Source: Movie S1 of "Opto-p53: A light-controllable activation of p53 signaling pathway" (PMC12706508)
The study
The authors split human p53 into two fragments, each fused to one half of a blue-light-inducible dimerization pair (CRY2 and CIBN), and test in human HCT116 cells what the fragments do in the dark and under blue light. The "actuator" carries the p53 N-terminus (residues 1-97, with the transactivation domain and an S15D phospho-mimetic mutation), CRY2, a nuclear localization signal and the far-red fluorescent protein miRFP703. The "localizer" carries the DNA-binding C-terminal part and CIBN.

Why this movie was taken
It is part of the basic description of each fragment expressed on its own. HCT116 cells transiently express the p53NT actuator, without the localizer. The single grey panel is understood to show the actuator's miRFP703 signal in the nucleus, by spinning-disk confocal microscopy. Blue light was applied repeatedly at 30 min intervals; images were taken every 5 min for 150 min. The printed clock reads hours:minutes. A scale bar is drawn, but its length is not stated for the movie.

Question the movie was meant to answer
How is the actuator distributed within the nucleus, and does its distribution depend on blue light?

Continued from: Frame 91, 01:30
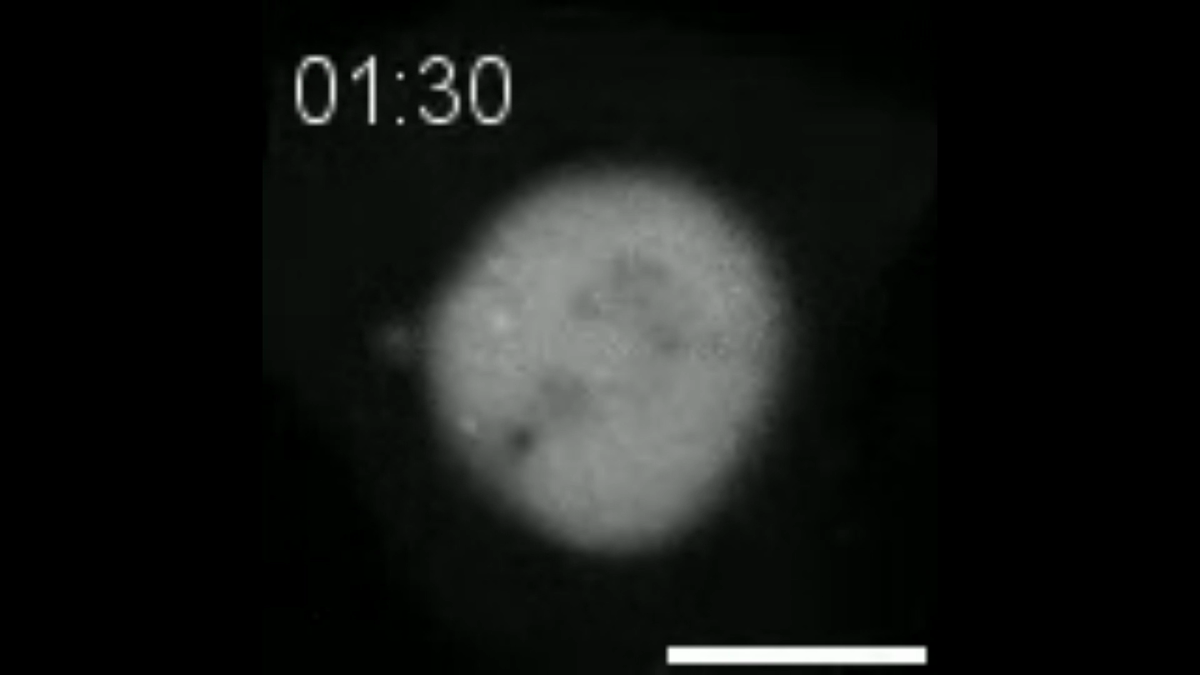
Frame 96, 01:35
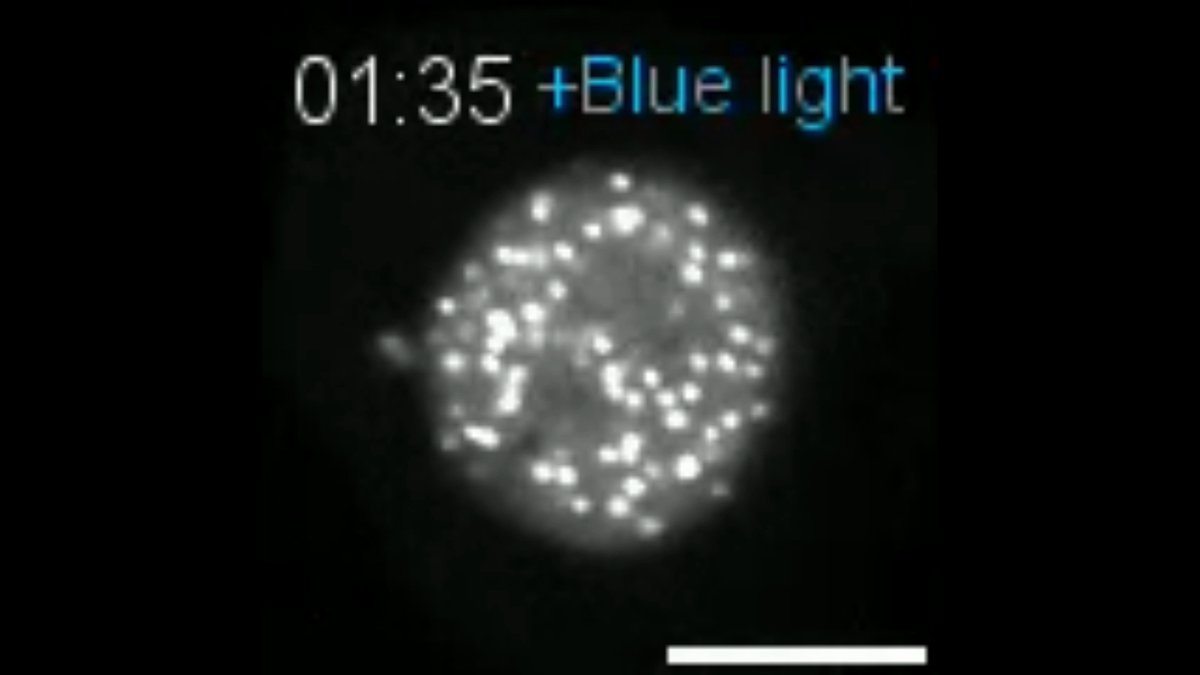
The actuator has clustered again in the first frame after the blue-light mark returns, as predicted. Some 70 bright foci fill the nucleoplasm and the pool between them has dropped by about 15%, so the remixed actuator remained competent to assemble. A second marked onset, 60 min after the first, makes light dependence much firmer. Without a localizer, photoexcited CRY2 self-association remains the likeliest driver, although p53-part contacts could still contribute.

Foci appear across regions that looked even at 01:30, so most probably assembled afresh. They also show little preference for the sites occupied at the end of the first lit period, which argues against fixed assembly sites on chromatin. One of the two faint traces left at 01:30 lies within the largest new cluster, as if residual oligomers had seeded it, but the other is only near a focus, and two traces are too few to exclude chance. The probable nucleoli again lack bright foci, suggesting that their contents still limit assembly there. The small body beside the nucleus shows only an elongated haze, so clustering there is unclear.

The unmarked 00:05 episode does not fit this cycle and may reflect other light exposure.

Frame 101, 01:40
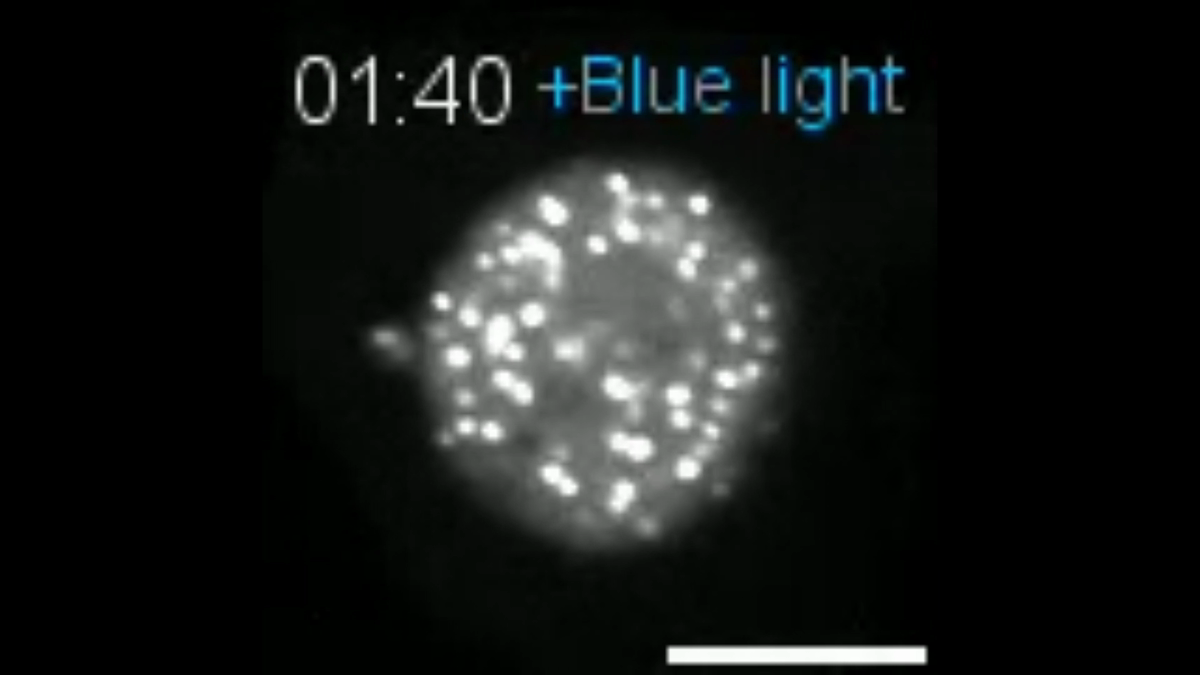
The actuator stays clustered under the second marked lit period, and the pool between clusters remains low, so CRY2 contacts are probably still being renewed. As in the first lit period, early assembly into many foci is followed by rearrangement into fewer, often larger ones. The group of small foci between the lower nucleolus and the nuclear edge is now mostly a close pair of larger foci, and a row beside the upper nucleolus, with its neighbours, has become a hooked cluster. Neighbours have probably collided and joined, although exchange through the pool or movement out of the optical section could also thin them.

The hook has not rounded up, while an elongated cluster near the nuclear edge now appears as two foci. Some contacts therefore seem slow to relax, and others were probably only touching or unresolved. The small body beside the nucleus now shows a distinct focus, supporting clustering there, which was unclear at 01:35. The probable nucleoli still exclude bright foci.

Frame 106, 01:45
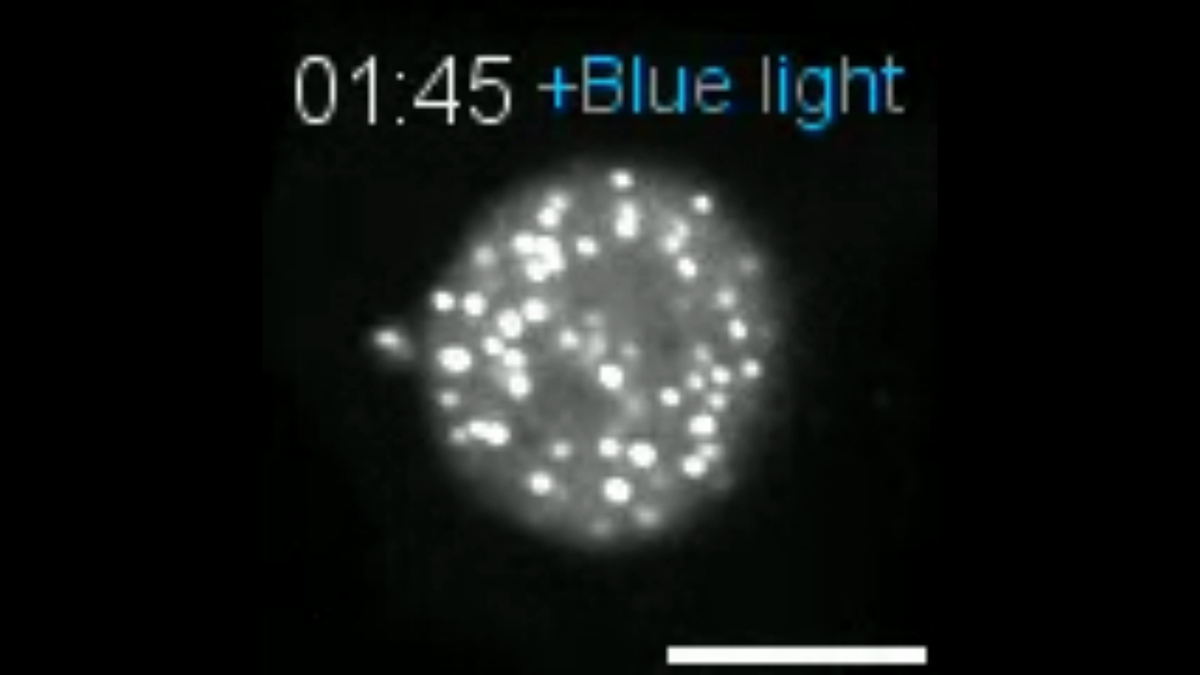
The actuator stays clustered 10 min into the second marked lit period, and the pool between clusters is still low, so CRY2 contacts are probably still forming about as fast as they break. Total clustering therefore looks steady, while individual clusters keep changing partners and shape.

Some clusters are compacting. Two elongated or paired clusters near the lower nuclear edge are now single round foci, and the hook beside the upper nucleolus has drawn into a tighter, still lobed mass. This fits neighbours fusing and slowly relaxing, so the hook was less fixed than I suggested at 01:40, though rotation could also shorten it. Other neighbours part: a touching pair below the lower nucleolus is now two round foci, so contact does not always lead to fusion. Surface properties or chromatin between them may prevent it.

Several foci near one nuclear edge have dimmed or disappeared, probably by merging or leaving the optical section. The probable nucleoli remain free of bright foci.

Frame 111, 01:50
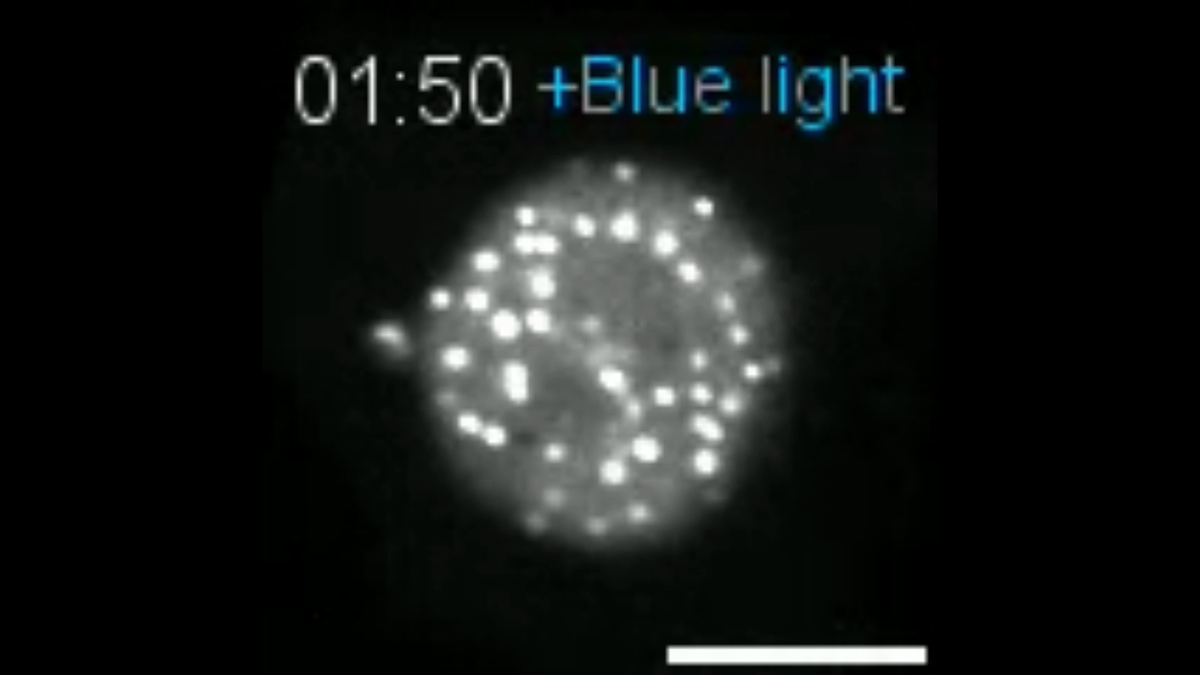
The actuator remains clustered 15 min into the second marked lit period, and the pool between clusters is still low, so CRY2 contacts probably continue to be renewed. Neighbouring clusters keep meeting and parting.

The lobed mass beside the upper nucleolus has opened into a close pair and separate round foci. I was wrong at 01:45 to read its tightening as fusion; at least part of it was probably foci packed too closely to resolve. An elongated cluster near the lower nuclear edge likewise now shows two touching foci.

Other sites fit joining. Two foci below the lower nucleolus are replaced by one midway between them, and elongated or paired clusters above the upper nucleolus are now single and round. Movement through the optical section could mimic either outcome.

Several foci now line the upper nucleolus without entering it, which fits exclusion by its contents and does not require binding to its surface. The small body keeps its focus.

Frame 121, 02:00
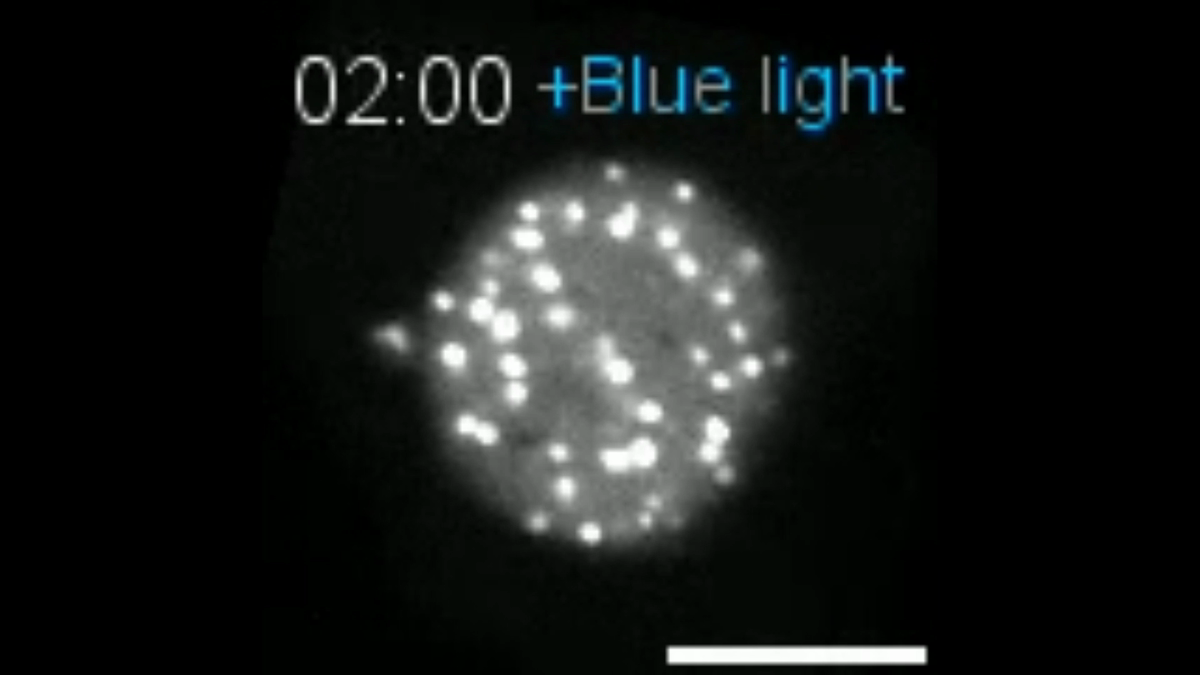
The actuator holds a steady clustered state 25 min into the second marked lit period. About 40 foci are present at both 01:50 and 02:00 and the pool between them stays low, so coarsening has largely stalled although neighbours still move and touch. CRY2 contacts are probably still being renewed.

Contact rarely ends in fusion here. Foci beside the upper nucleolus lined up as one continuous chain at 01:55, then separated into compact foci by 02:00. An elongated cluster beside the lower nucleolus resolved into two round foci, so it was probably a touching pair, while two foci below that nucleolus drew together and now touch. Another pair near the nuclear edge stayed joined for 10 min without rounding up. Slowly relaxing CRY2 contacts or intervening chromatin could resist merging, though movement through the optical section may mimic some changes. I therefore gave fusion too much weight at 01:40.

The probable nucleoli remain clear of foci.

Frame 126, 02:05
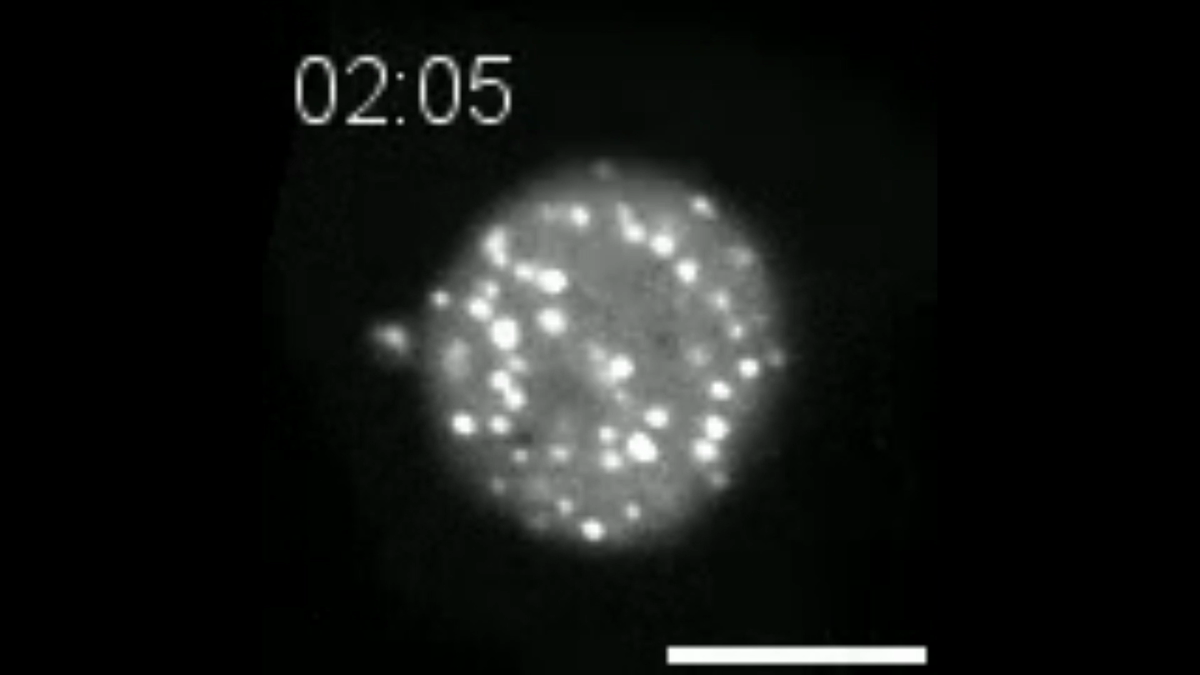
The clusters are starting to release actuator again as the blue-light mark disappears, as they did at 01:05. Many foci have dimmed and the pool between them has risen by nearly a tenth, so CRY2 is probably reverting and broken contacts are no longer being renewed. The second marked period ran from 01:35 to 02:00, matching the first, so clustering and release now both follow the light cycle.

Release begins more gently this time: foci are about as numerous as at 02:00, whereas roughly a quarter had gone at 01:05. When within the gap the light ended is not shown, so this need not mean tougher clusters. Losses are uneven: a bright focus near the nuclear edge, level with the small body, has become a haze, while similar foci nearby persist. Movement out of the optical section could explain that one, but not the rise in the pool.

The touching foci below the lower nucleolus did not become one; a large focus now sits beside two smaller ones. A joined pair near the nuclear edge has also separated, consistent with contact without fusion. The small body keeps its focus, and the probable nucleoli remain clear.

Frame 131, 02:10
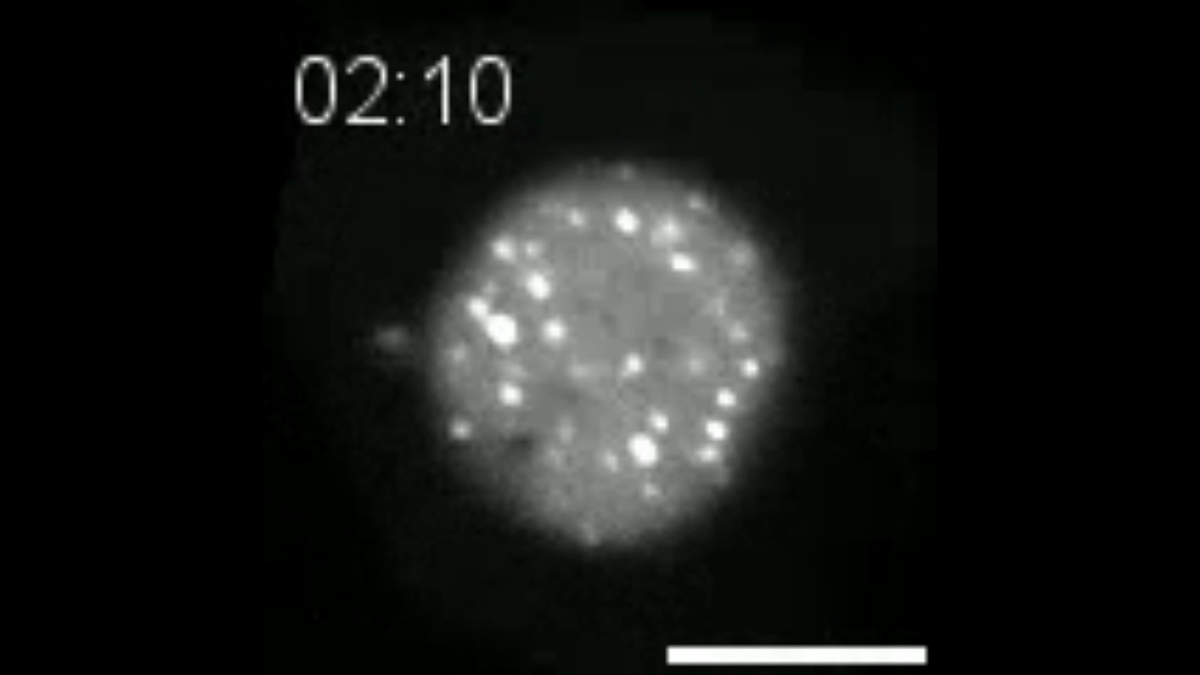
The clusters are now emptying quickly as CRY2 probably reverts without fresh excitation. About half of the bright foci have vanished or faded to haze since 02:05, most survivors are smaller, and the pool between them is clearly brighter, so actuator is again being released rather than destroyed. Release lags behind the first cycle, however: compared with the last lit frame, about 40% of the focal signal remains, against about 30% at 01:10. Clusters after the second lit period may therefore be harder to dissolve, though an earlier end of illumination in the first cycle could give the same lag.

Size now matters. Larger, brighter foci at 02:05 are clearly more likely to survive, unlike after the first lit period. Beside the lower nucleolus, the largest focus persists while one of its two small neighbours is gone and the other is faint, and a large focus on the side facing the small body also survives. There are exceptions: a bright focus at the lower nuclear edge has almost disappeared, perhaps by leaving the optical section. A touching pair beside the lower nucleolus is now one focus that is no larger, suggesting loss of a partner more than fusion.

The small body's focus has faded, but a similar fading at 01:05 proved temporary.

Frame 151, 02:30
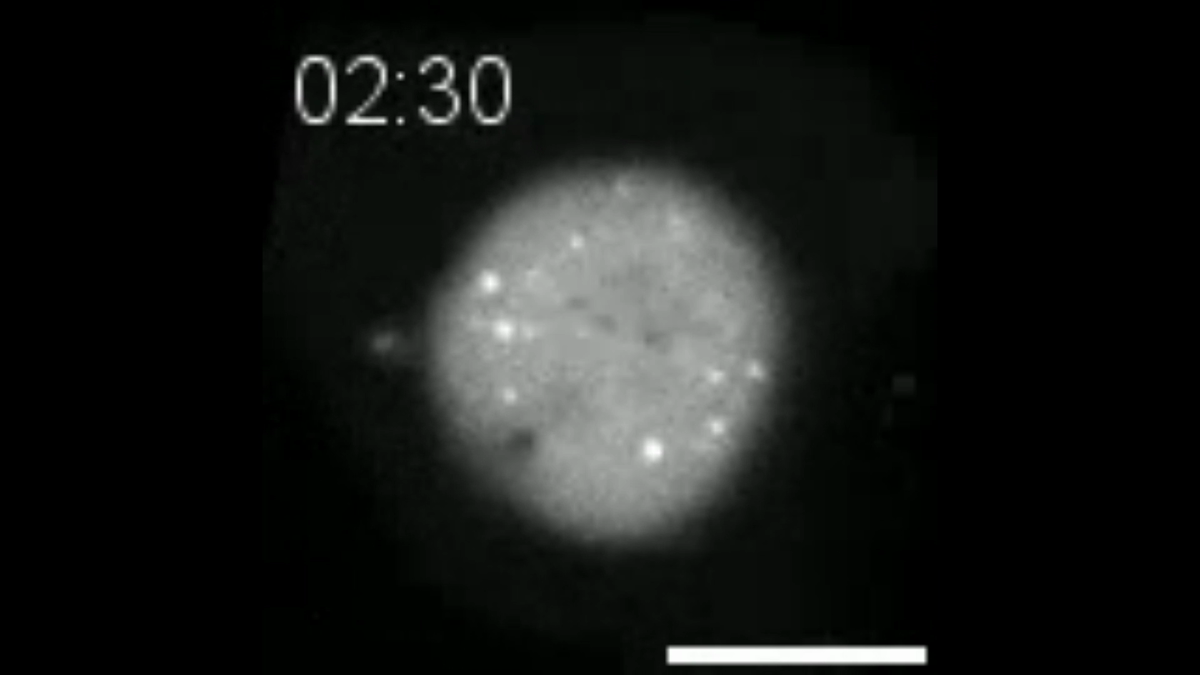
The actuator has largely redissolved, but this second reversal is slower and stops short of the first. Foci thinned steadily to about half a dozen by 02:25, halving roughly every 8 to 11 min rather than every 4 to 5 min. About eight compact foci remain at 02:30, where only faint traces were left at 01:30. The pool between them brightened and evened out, as expected if CRY2 reverts in the dark and releases actuator. This strengthens the lag seen at 02:10, although one cell and two cycles cannot establish a trend.

The two largest foci at 02:10, below the lower nucleolus and on the side facing the small body, lasted at least to 02:25 while shrinking, and one still sits at or near each site. Larger foci thus tend to outlast smaller ones in this cycle. In other cells large clusters of CRY2 variants outlive the light by an hour or more while small ones vanish within 10 min, perhaps because secondary contacts hold them (PMC5601944). Several small foci appear or sharpen between 02:25 and 02:30 without a blue-light mark. They probably moved into the optical section, though limited reassembly is possible.

The whole nucleus is now about 30% brighter than at 00:00, so the pool exceeds its starting level. Continuing expression would explain this and could favour clustering, but a focus change, which may also have blurred the upper nucleolus, is not excluded. Overall, two marked cycles show light-dependent, largely reversible clustering without the localizer.

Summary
The actuator carries p53's transactivation domain but no DNA-binding region, so alone it behaves as a soluble nuclear protein. At 00:00 it filled the nucleoplasm almost evenly and was scarcer in two probable nucleoli. About twenty small foci appeared at 00:05, without a blue-light mark, and had nearly gone by 00:10. When the mark appeared at 00:35, actuator gathered into some 70 to 80 foci and the diffuse pool fell by about a fifth, so much of the protein stayed outside visible foci. The likeliest cause is photoexcited CRY2 self-associating, since no localizer supplied CIBN. Foci persisted to 01:00, touching, parting and sometimes perhaps fusing, while sparing the nucleoli. After the mark vanished at 01:05 they halved in number about every 5 min and the pool refilled, leaving only traces at 01:30, as expected if CRY2 reverts in the dark over minutes. The cycle repeated, with clustering from 01:35 to 02:00 and release from 02:05, but this release was about half as fast and about eight compact foci remained at 02:30. The nucleus also brightened by about 30% over the movie, through continuing expression or a focus change. Clustering thus moves existing actuator between dissolved and assembled states, largely reversibly.

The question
In this cell, the movie answers both parts clearly at the descriptive level. Without marked light the actuator is mostly diffuse in the nucleoplasm and reduced in the probable nucleoli (00:00, 00:10–00:30, 01:30; the upper nucleolus becomes faint later). Under marked light part of it is concentrated in foci (00:35–01:00, 01:35–02:00), and after each period it disperses (01:05–01:30, 02:05–02:30). Two matched cycles make light dependence strong. Three limits remain: the unmarked 00:05 episode is unexplained, the last reversal is slower and incomplete, and this is one cell without a never-lit control. The cause is answered only partly, because CRY2 self-association is not separated from contacts made by the p53 part.

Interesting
1. Clusters may become harder to dissolve with repetition. Foci disappeared about half as fast after the second lit period, and only then did larger ones clearly last longer. Rising actuator level, ageing of the contacts or a different end of illumination could each explain this. New foci showed little preference for earlier sites, so lasting assembly sites are not supported. Confidence is low to moderate, with two cycles in one cell. Test with fast 3D imaging over many cycles and cells of different expression level.

2. Clusters touch or crowd together for minutes, yet often separate instead of fusing. They may be gel-like, or kept apart by chromatin; in models the chromatin network slows the coalescence of nucleoli (PMC8613291). Confidence is moderate for limited fusion, low for the cause. Test with photobleaching recovery inside foci, and 3D tracking after loosening chromatin.

3. Foci carry a transactivation domain without DNA binding, so they might capture coactivators away from genes, giving the actuator its own light effect. This is speculative; the movie shows no coactivators. In the paper's Movie S2, under continuous light, the p53 reporter in a cell with the p53 N-terminal half alone rose less than twofold in 24 h, against more than sixfold with both halves, so the actuator alone does not strongly activate it there. That does not test capture of coactivators. Test by imaging p300 or Mediator and measuring transcription under light, with CRY2-only and transactivation-dead controls.

